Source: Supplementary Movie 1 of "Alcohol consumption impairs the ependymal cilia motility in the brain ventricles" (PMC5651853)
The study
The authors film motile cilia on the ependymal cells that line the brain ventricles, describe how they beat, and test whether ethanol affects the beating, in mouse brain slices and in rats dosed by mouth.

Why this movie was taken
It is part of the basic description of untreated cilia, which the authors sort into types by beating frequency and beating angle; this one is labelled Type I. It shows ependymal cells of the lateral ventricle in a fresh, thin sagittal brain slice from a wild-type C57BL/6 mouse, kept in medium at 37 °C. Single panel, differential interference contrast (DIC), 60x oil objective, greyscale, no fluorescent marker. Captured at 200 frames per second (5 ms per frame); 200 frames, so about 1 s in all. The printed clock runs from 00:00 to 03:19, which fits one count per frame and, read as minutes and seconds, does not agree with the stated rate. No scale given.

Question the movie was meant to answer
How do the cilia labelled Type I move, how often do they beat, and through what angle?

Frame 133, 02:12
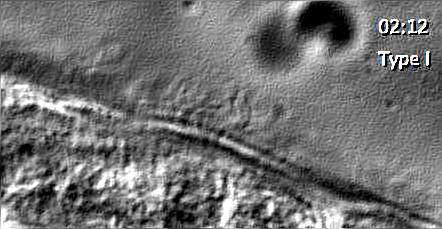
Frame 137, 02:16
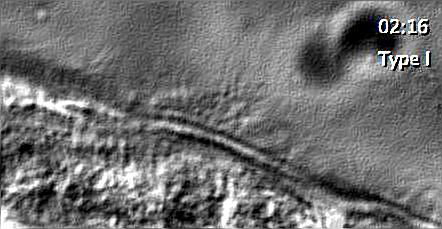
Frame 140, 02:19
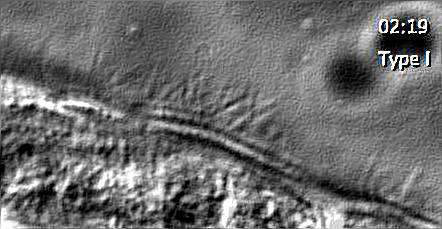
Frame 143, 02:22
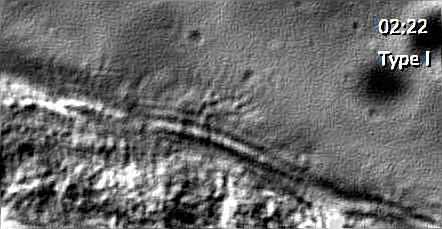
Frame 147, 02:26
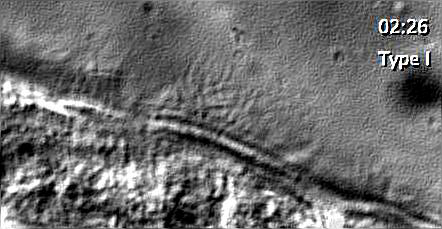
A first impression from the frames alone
Synchrony fades and returns, as if two groups of cilia with slightly different rates drift in and out of phase. Early on the tuft swings together. Its mean lean flattens at about 01:51-02:01, swings fully near 02:08-02:11, runs with its halves out of step at 02:13-02:22, varies little again from about 02:51 to 03:08, then swings widely at 03:11-03:16. Individual cilia keep moving in the flat stretches. The two flat stretches are centred roughly 60 counts (0.3 s) apart, so two oscillator groups differing by about 3 Hz would explain them. That is close to the apparent fall from 37 to 33 Hz, so the late 'slowing' could be a change in which group dominates. Weakly coupled subgroups on one cell, or two overlapping cells at different depths, would both fit. Two episodes do not establish a period.

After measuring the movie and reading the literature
Brain cilia drift out of step, then regroup
In a one-second film of one tuft of mouse brain-ventricle cilia, patches drift out of step while most keep beating, but irregularly, and two groups with fixed, slightly different rates do not explain it.

Ependymal cilia stand in tufts and must beat roughly together to move fluid. The first reader saw one tuft's common swing fade and return, and proposed two groups of cilia 3 Hz apart.

The proposed cause was tested and failed. Two steady rates, with any phase and weight in each zone, leave about 60% of the beat signal unexplained, where simulations of that model leave at most about 41% at the measured noise; 0 of 60 simulations fitted as badly. Allowing cilia to fade in and out together does not rescue it. The upstream/downstream version also predicts far less coherence (0.14) than observed (0.66). A central patch against its flanks passed the coarser test but not the direct fit.

The fading itself is partly confirmed. Filament lean oscillates near 35 Hz in the tuft and not in fluid. The common swing is small in frames 105-122, large at 128-132, small at 134-150 and 172-189. In 112-122 the cilia keep beating locally while the two halves are near antiphase. A locked tuft with measured noise does not do this (0 of 200). Against the description: frames 30-45 also dip, although fluid is quiet there too; the dips are irregular; the last stretch has weaker local signal; and the dip near 112 becomes shallower when standing phase lags are removed, the deepest then lying near 143-148.

The tuft's pooled rate falls from 36.2 to 33.7 Hz. That is only moderately secure, and changes in single zones are within error.

The simplest reading is noisy patches that lock and slip. Independent wandering of zones matches the summary statistics, but coupling, depth and the number of cells are untested. One focal plane and one second cannot separate one cell from two overlapping cells.

Significant episodes recur in 3 of 9 patches, in 2 of 5 other movies. The paper reports only mean rates and angles. Nearest known are local synchrony in zebrafish and phase slips in Chlamydomonas, so this is a case of a known kind.

A side result: this tuft, presented as Type I with at least 60 Hz, beats near 35 Hz at the stated frame rate, and the Type I ethanol movie contains a 48 Hz patch. These are single fields and do not test the paper's averages.

A recording of at least 10 s with a membrane marker would decide what slips.

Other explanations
1. Two steady groups 3 Hz apart, split upstream/downstream: about 2%. Predicted coherence 0.14 (5-95% 0.04-0.28), observed 0.66; antiphase run 36 frames predicted, 18 observed.
2. Two steady groups in another arrangement, e.g. central patch against flanks: about 8%. The summary statistics did not exclude it (coherence 0.6, run 16), but the direct two-rate fit did, 0 of 60, at two heights; best spacing 1.5 Hz, not 3. Kept above zero because a group whose visibility changes independently, zone by zone, was not modelled.
3. Overlapping cells at different depth, focus or visibility change: about 20%. Crossing filaments are visible and a dark shadow overlies the tuft in frames 40-55. Not testable in one plane without a membrane marker.
4. Measurement noise alone: about 3%; rejected by checks, provided that noise in fluid or side-bands represents noise in the tuft. Against certainty: control phase also jumps when its amplitude is low.
5. Fixed metachronal lag alone: about 2%. A lag of 0.5-1.5 rad exists and deepens the 112 dip, but being constant cannot make swings come and go.

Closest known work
Nearest: PMC9940908 (opened by passages), zebrafish nose and brain: cilia synchronize only locally, in frequency patches; cilia of one cell beat at similar rates. Same: incomplete, local synchrony. Differs: species, and 20-30 s analysis windows.
PMC3973360 (opened by passages), Chlamydomonas: transient stochastic loss of synchrony, phase slips of weakly coupled noisy flagella. Same: lock and slip. Differs: two tracked flagella over thousands of beats.
PMC3555703 (opened by passages): rat ependymal cilia at high speed; says synchrony can be read from such film; no slip analysis in passages read.
PMC7790191, PMC9680496: abstract openings only.
Left as new: only the sub-second loss and return of step in a mouse ependymal tuft.

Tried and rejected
Whole-region intensity spectra: dominated by debris and fluid; structure-tensor lean: same 35 Hz peak, noisier. 2D phase maps: no clear cell boundary. Clock digits give false peaks near 20, 40, 60, 80 Hz in block spectra; text blocks excluded. Withdrawn: zone-by-zone slowing. Dropped: Movie 3's 43.5 Hz patch as a repeat, since locked-plus-noise gives such a run in 14% of simulations.

